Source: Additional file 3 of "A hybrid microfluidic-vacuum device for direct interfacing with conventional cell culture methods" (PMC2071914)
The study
The authors built a PDMS device that is held by vacuum onto cells already growing in an ordinary culture dish and produces gradients of soluble factors. They test it with live/dead imaging of mouse neural precursor cells and with a cancer cell migration assay.

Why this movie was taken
It is the phase contrast record of the gradient region in the live/dead assay. Wild-type CD1 mouse telencephalic precursors (from day 12.5 embryos) were plated on poly-D-lysine and laminin for 24 h before the device was applied. Three inlet streams merge into one 800 µm wide channel; medium with 50 mM hydrogen peroxide was put in the right reservoir after time-lapse monitoring began, and the other inlets lacked it. Flow was 0.3 µl/min, with the gradient across the channel. Propidium iodide, a dead-cell dye, was preloaded but is not shown in this phase contrast view. Single panel; images were taken every 1 min; the printed clock runs 00:00 to 02:00, apparently hours:minutes. No scale bar.

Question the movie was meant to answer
How do the cells look and behave over time at different positions across the channel during exposure to the gradient?

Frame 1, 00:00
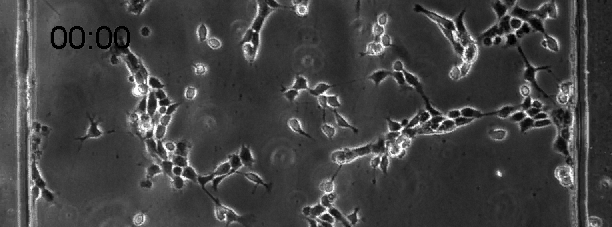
These are neural precursors from the embryonic mouse telencephalon, a mix of dividing progenitors and probably some young neurons. They grip laminin through integrins, while actin and microtubules hold their processes out and ion pumps maintain cell volume. The channel is their new environment: its streams flow side by side without turbulence, so peroxide should spread sideways only by diffusion, setting a dose that falls from the source wall to the opposite one. Hydrogen peroxide crosses membranes readily, oxidizes thiols and lipids and, with iron, yields hydroxyl radicals. Catalase and glutathione peroxidase normally clear micromolar amounts; 50 mM should overwhelm them near the source, so the experiment asks whether injury follows position.

For now the population looks mostly healthy and attached across the whole width. Phase-dark, spread cells form chains and clusters, and near the presumed source wall a multipolar cell extends long, smooth processes between neighbouring groups. Scattered rounded, bright-haloed cells occur on both sides; they could be mitotic, loosely attached or already dying, and a pale, low-contrast cell beneath the chain may be compromised. Because peroxide was added after recording began, these are best read as baseline variation, with no clear damage gradient yet.

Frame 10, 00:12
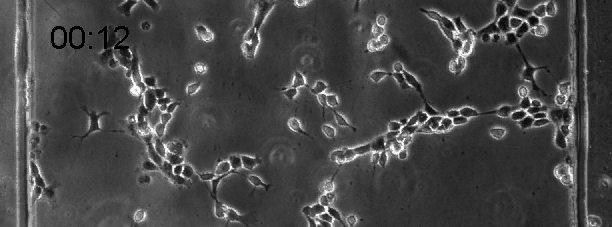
The precursors are still remodelling their shape and contacts across the whole channel, so adhesion and actomyosin seem to be working and no dose-ordered injury has appeared. Near the presumed source wall, one tapered cell shortens toward the upper cluster and rounds against it, mostly between 00:04 and 00:08, as contraction plus loosened integrin grip would produce. Yet its multipolar neighbour, just as close to that wall, keeps its long processes and broadens the foot of one. On the far side, the isolated star-shaped cell reshapes its arms, two separate cells come together, and the chain's lower branch draws into an arch. A spread cell at the lower centre also rounds up.

Such rounding could be early oxidative stress, ordinary motility or entry into mitosis. Peroxide may not yet have reached these cells, or its damage may lag behind arrival. The pale cell beneath the chain becomes more compact and sharply outlined while staying in place, so my suspicion that it was compromised is weakened.

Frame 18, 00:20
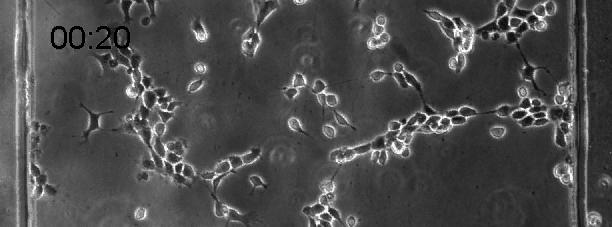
The precursors farther from the presumed source are still actively remodelling, while source-side and mid-channel cells have become much quieter and slightly more compact. This is a first difference by position: over a few minutes the far chain now changes its texture several times more than cells in the other half of the channel. In the far-side chain, a bulging cell group flattens into a darker, elongated form, and a cell near the chain's top spreads a pointed process outward. Such changes need actin assembly and fresh integrin grip. The bright round cell there loses about a quarter of its brightest area without clearly widening, so it may be flattening slightly, though it has not re-spread. The lower arch straightens, and the small cell beneath it pulls in its processes and rounds, so contraction also occurs here.

In mid-channel, some angular cells become smoother and more oval. Toward the source, the chain largely holds its layout and the multipolar cell keeps its arms. Early peroxide could be stalling motility by oxidizing actin regulators or draining ATP. But the far chain was already the livelier group at the start, so differences in cell type or crowding could explain part of it. No widespread detachment or lysis is evident.

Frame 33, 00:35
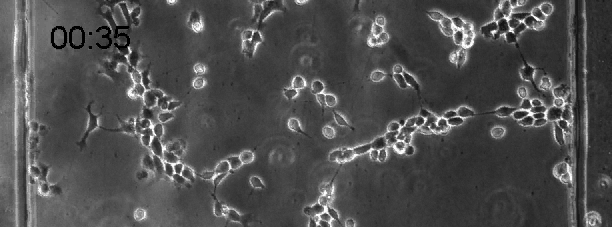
The split by position is now clearer: precursors far from the presumed source keep moving, while those near it barely migrate and instead round up in place. On the far side, the star-shaped cell redistributes its arms, lengthening along one axis and holding a thin process out to the chain, which requires working actin, microtubules and ATP. Cells at the chain's top also reshape their dark processes. Rounding occurs here too, in the lower cell of a nearby pair and at the branch tip, so rounding alone does not mark peroxide injury.

Toward the source, the group beside the packed cluster, formerly drawn out in long tapers, compacts into bright, rounded cells, and a small gap opens between it and the cluster. The packed cluster itself stays mostly angular and the multipolar cell keeps its arms, while the pale cell below slowly loses its corners. Peroxide may be inactivating GAPDH, whose active-site cysteine it oxidizes [PMC11668361], draining ATP or oxidizing cytoskeletal proteins, so that cells lose motility and spreading before their membranes fail. Intact outlines argue against widespread lysis but cannot prove viability. The rounded cell beside the multipolar cell arrives abruptly by 00:30, after a loose body passes at 00:27, so it probably drifted in and lodged rather than dividing there.

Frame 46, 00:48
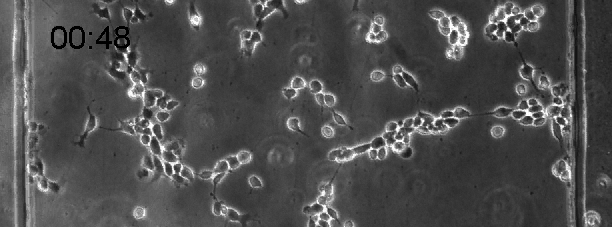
The source-side precursors are now pulling in and losing contact with each other on a wider scale, as expected if injury follows dose. In the packed cluster at the upstream end of that side, angular, tightly fitted cells gradually become rounder and bright gaps open between them. The group beside the wall loosens similarly. Oxidized actin, weakened cadherin and integrin adhesion, or shrinkage from potassium and water loss could each do this. The multipolar cell keeps its main processes, but its thin side branch fades to a faint, dotted thread, perhaps from microtubule breakdown or calcium entry. A large cell at the wall turns from dark to pale between about 00:44 and 00:48, consistent with swelling. On the lower edge of the source-reaching chain, a small round knob turns darker and enlarges over the same few minutes. It could be a growing bleb or a neighbour changing volume, and phase contrast cannot confirm death in either cell.

On the far side, the star-shaped cell slims and redraws its arms, and the chain's top cells pull back their processes and regroup. These cells still change more than those in mid-channel, but they are slowing as well, so the loss of motility may be reaching them later.

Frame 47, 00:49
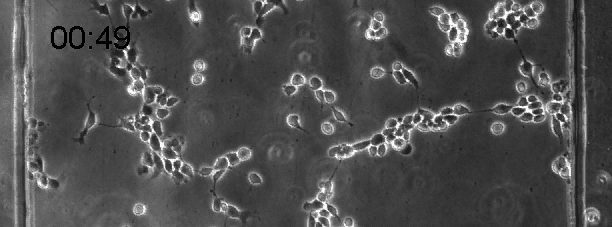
The precursors do not visibly change during this single minute. Cells, processes and gaps all shift together by the same small amount, which reflects movement of the field rather than migration or contraction.

The stillness does say something about the tempo of injury. In the chain reaching toward the source, cells keep their outlines and contacts, and the fine processes linking the small group above it to its neighbours stay in place. No cell there bursts, blebs or detaches. The retraction and gap-opening noted by 00:48 therefore neither reverse nor visibly advance, as expected if loss of ATP, cytoskeletal control and adhesion builds over many minutes rather than in one sudden membrane failure. On the far side the star-shaped cell also holds its arms, but one minute is too short to say its motility has stopped. Preserved outlines still cannot show which cells remain viable.

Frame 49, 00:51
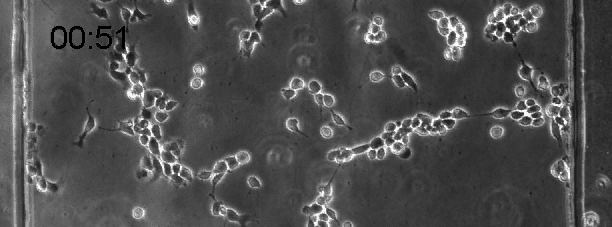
The source-side precursors are starting to part along a weak boundary: the small packed cluster draws away from the group against the wall. A narrow grey gap opens between the cluster's edge and the large pale wall cell, while contacts inside each group hold. Cells whose integrin grip is failing but whose cadherins still bind would pull into separate clumps in this way, as would swelling and rounding of the pale cell at the boundary. The move is less than half a cell width so far.

In the small group above the source-side chain, the dark, tapered cell keeps its length. The hair-thin thread bridging its tip to the chain fades by 00:51, but the field shifts and refocuses over these same minutes, so the fading cannot be read as retraction. Along the chain's lower edge just below, a shared, flattened margin becomes slightly more lobed, suggesting rounding or early blebbing, though this is near the limit of what can be judged. Farther along that edge the dark knob persists at unchanged size, already longer-lived than motile blebs, which usually retract in one to two minutes [PMC4632591]. No cell detaches or bursts, and the star-shaped far-side cell keeps its arms.

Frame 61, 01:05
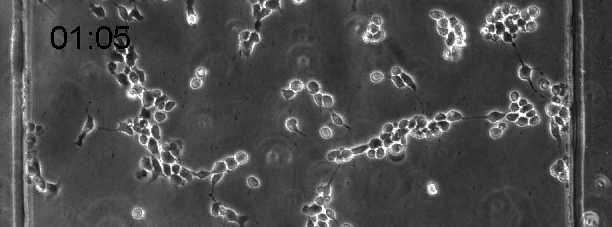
A source-side precursor now blisters, the first sign of membrane failure in this movie. Between 00:57 and 01:00 the dark knob on the chain's lower edge gives way to a broad, smooth, dark crescent roughly 20 µm across, capping the large pale cell, and it stays. Membrane freed from a failing cortex and filled by water would do this. In the companion propidium iodide recording of the same field, diffuse stain begins in this bulge at about 00:57 and fills it progressively, so its membrane is leaking.

The other source-side precursors stay attached. The small cluster moves farther from the wall group and closes against the rounded cell above it by 01:00, probably by cohesive contraction, while the thread joining it to the chain stays taut. A small round body lodges abruptly by 00:55 between the spindle-shaped cell and the round one below. It is stained when it arrives, so it is probably a captured dead fragment, not a daughter cell.

A larger ragged body leaves the edge of the curved cluster at 00:55, crosses the chain by 01:03, and at 01:04 a compact, refractile body sits just downstream, probably the same one lodged. On the far side, arms persist but remodelling has nearly stopped.

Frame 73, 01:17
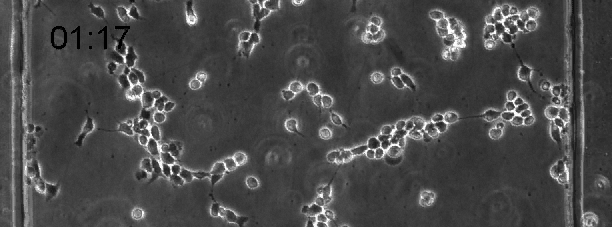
Membrane damage extends along the source-reaching chain, while most precursors stay attached. A second, smaller dark bulge appears on the chain's lower edge, closer to the source than the first, at about 01:09-01:11. In the companion recording, propidium iodide enters there from about 01:09, and also labels the rounded cell that lodged beside the multipolar cell at 00:30. That cell's outline had stayed intact for over half an hour, so membrane entry of the dye trails rounding by a long way. The curved cluster nearby starts to look grainy, as its cells lose smooth borders. Beside the wall, the large pale cell becomes rounder and paler, consistent with swelling, while the taut thread to the chain persists. A rounded cell settles at the edge of the upper source-side cluster by 01:07, more likely captured or pushed out than newly divided.

The isolated refractile body toward the source, which arrived with the flow, stays compact through 01:15, then by 01:17 is a broader, lobed body about one diameter downstream. A loosely held aggregate rolling onward explains this better than injury in place.

Far-side cells now barely remodel either. Stopping later than mid-channel cells fits a lower dose acting more slowly, so their quiet does not erase the gradient.

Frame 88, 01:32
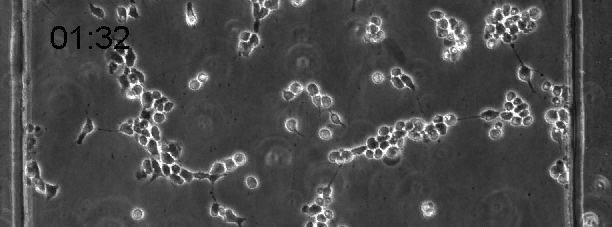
Migration has stopped across the whole channel, but source-side precursors keep losing their structure. Chains, contacts and the taut thread all persist, so neither side detaches in mass. In the companion recording of peroxide-free inlet channels under flow, cells keep crawling and spreading for the full two hours, so handling and imaging alone probably do not explain this quiet; peroxide that has spread across the stream is the likelier cause.

Toward the source, the curved cluster turns grainy and its borders blur, and propidium iodide enters cells there at about 01:20-01:23 in the companion recording, as well as one in the neighbouring upper cluster. Beside the wall, the tapered cell shortens, retracting its tail almost fully and becoming a pale, rounded body with bright granules by 01:32, as failing substrate grip plus water uptake would produce. The smooth dark bulge on the source-reaching chain barely changes in phase contrast while its dye signal keeps rising. That fits a fluid-filled blister over a leaking cell rather than a flattened neighbour.

The isolated lobed body stays put until about 01:21, slips roughly half to one diameter by 01:22-01:24, then lodges and looks more compact, as expected for a loosely held aggregate.

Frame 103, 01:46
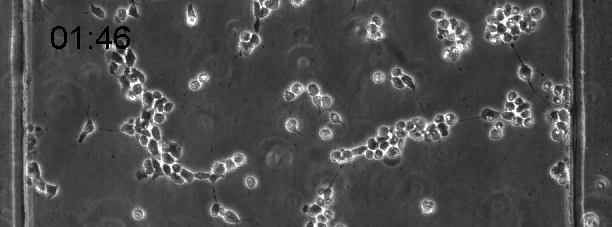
Slow swelling and rounding on the source side now ends in collapse of individual precursors. The large pale cell beside the wall, smooth and swollen for nearly an hour, abruptly becomes smaller, darker and granular between 01:45 and 01:46. Loss of cytoplasm through a ruptured membrane, leaving the nucleus and condensed remains, would do this in about a minute. The spindle-shaped cell at the cluster end of the taut thread loses its taper more gradually. It is still pointed at 01:37, blunter by 01:42 and a rounded body with a paler lobe by 01:46, although the thread remains. Losing the cortex's support while the cell takes up water would produce this, as would contraction after integrin grip weakens.

On the far side, the lower cell of the pair hanging from the chain pulls in its pointed tip and becomes a paler oval, and the angular cell at the wall slightly loses its corners. Peroxide is small and diffuses fast, so in this slow flow enough may have reached the low-dose side. The far chain and star-shaped cell barely change, and the source-side dark bulge persists. Rounding now occurs on both sides, but granular collapse is seen only toward the source.

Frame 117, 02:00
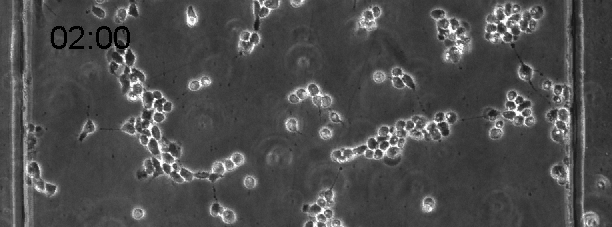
The precursors end the recording attached but immobile, and those nearest the source are the most damaged. The former spindle cell shrinks into a darker, grainier body with a faint halo while its taut thread survives, and the collapsed cell beside the wall stays dark and granular. In the companion recording, propidium iodide enters the wall cell at about 01:49 and the spindle cell at about 01:51, so both shape changes slightly precede or accompany membrane failure. In the spindle cell the stain also spreads diffusely into the pale lobe, marking it as part of a leaking cell.

In mid-channel, the two cells at the far end of the small arc draw toward its central cell, most clearly from about 01:53. A small cluster nearby shifts about one cell diameter against the direction in which loose bodies drift, mostly by 01:49. Flow cannot push it that way, so a tether is probably pulling on weakly gripping cells, by contraction or elastic recoil.

On the far side, the hanging pair's lower cell goes from oval to round by 01:51, and one chain cell takes up dye at about 01:55. Over two hours motility is lost everywhere, but blistering, granular collapse and new dye entry concentrate toward the source, a graded response in which rounding and arrest precede membrane failure.

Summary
Neural precursors stay spread when integrins hold laminin and actin and microtubules support their processes; cadherins join neighbours. Peroxide should enter by diffusion, oxidize proteins and drain ATP. At 00:00 angular, process-bearing cells occupy the whole width. Mid-channel and most source-side cells nearly stop moving by about 00:20 and round up, while the far chain keeps remodelling until about 00:45. The packed source-side cluster rounds mainly between 00:35 and 00:51, and a lower cluster parts from the wall group from about 00:50. Between 00:57 and 01:00 a source-side chain cell forms a broad, lasting blister. Later, the curved source-side cluster turns grainy, and a swollen wall cell collapses at 01:45-01:46. Far-side cells stop and partly contract, but few break down. The star-shaped cell ends with one short arm and a thread to the chain; the multipolar cell keeps thinned main arms. Most clusters stay attached, so adhesion outlasts motility and spreading.

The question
The movie and its companions answer it fairly well. Arrest and rounding come first toward the source and in mid-channel, later on the far side. In the companion propidium iodide recording of this field, dye-positive cells are present on both sides at 00:00. At least eight further attached cells then take up dye, from 00:57 on, all in the source-side 40% of the channel, against one in the far chain at about 01:55. In the upstream control recording, only the source-side inlet channel rounds; cells in the two others keep moving for two hours, so flow and imaging alone are unlikely causes. The response is graded, without a sharp boundary. The local dose is not measured, the far chain was livelier from the start, and this is one field, so crowding or cell type may contribute.

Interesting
1. Arrest precedes membrane failure by tens of minutes. In hippocampal neurons peroxide stops axonal transport hours before degeneration, and blocking ATP synthesis has similar effects [PMC3407799], so energy failure is a plausible but untested cause here. Test with an ATP sensor alongside propidium iodide, with catalase as a control.

2. The dark bulge on the source-reaching chain fills with diffuse dye from 00:57 and lasts an hour, whereas ordinary blebs retract in one to two minutes [PMC4632591]. It is very probably a blister on a leaking cell. Test with membrane and actin labels, and with osmotic protection to see whether swelling drives it.

3. Fine threads survive on both sides after their cell bodies shrink, even beside a dye-positive cell. They may be microtubule-supported neurites or passive retraction fibres. I am confident they persist but not of their identity. Test with live tubulin and actin labels or laser cutting to measure tension.

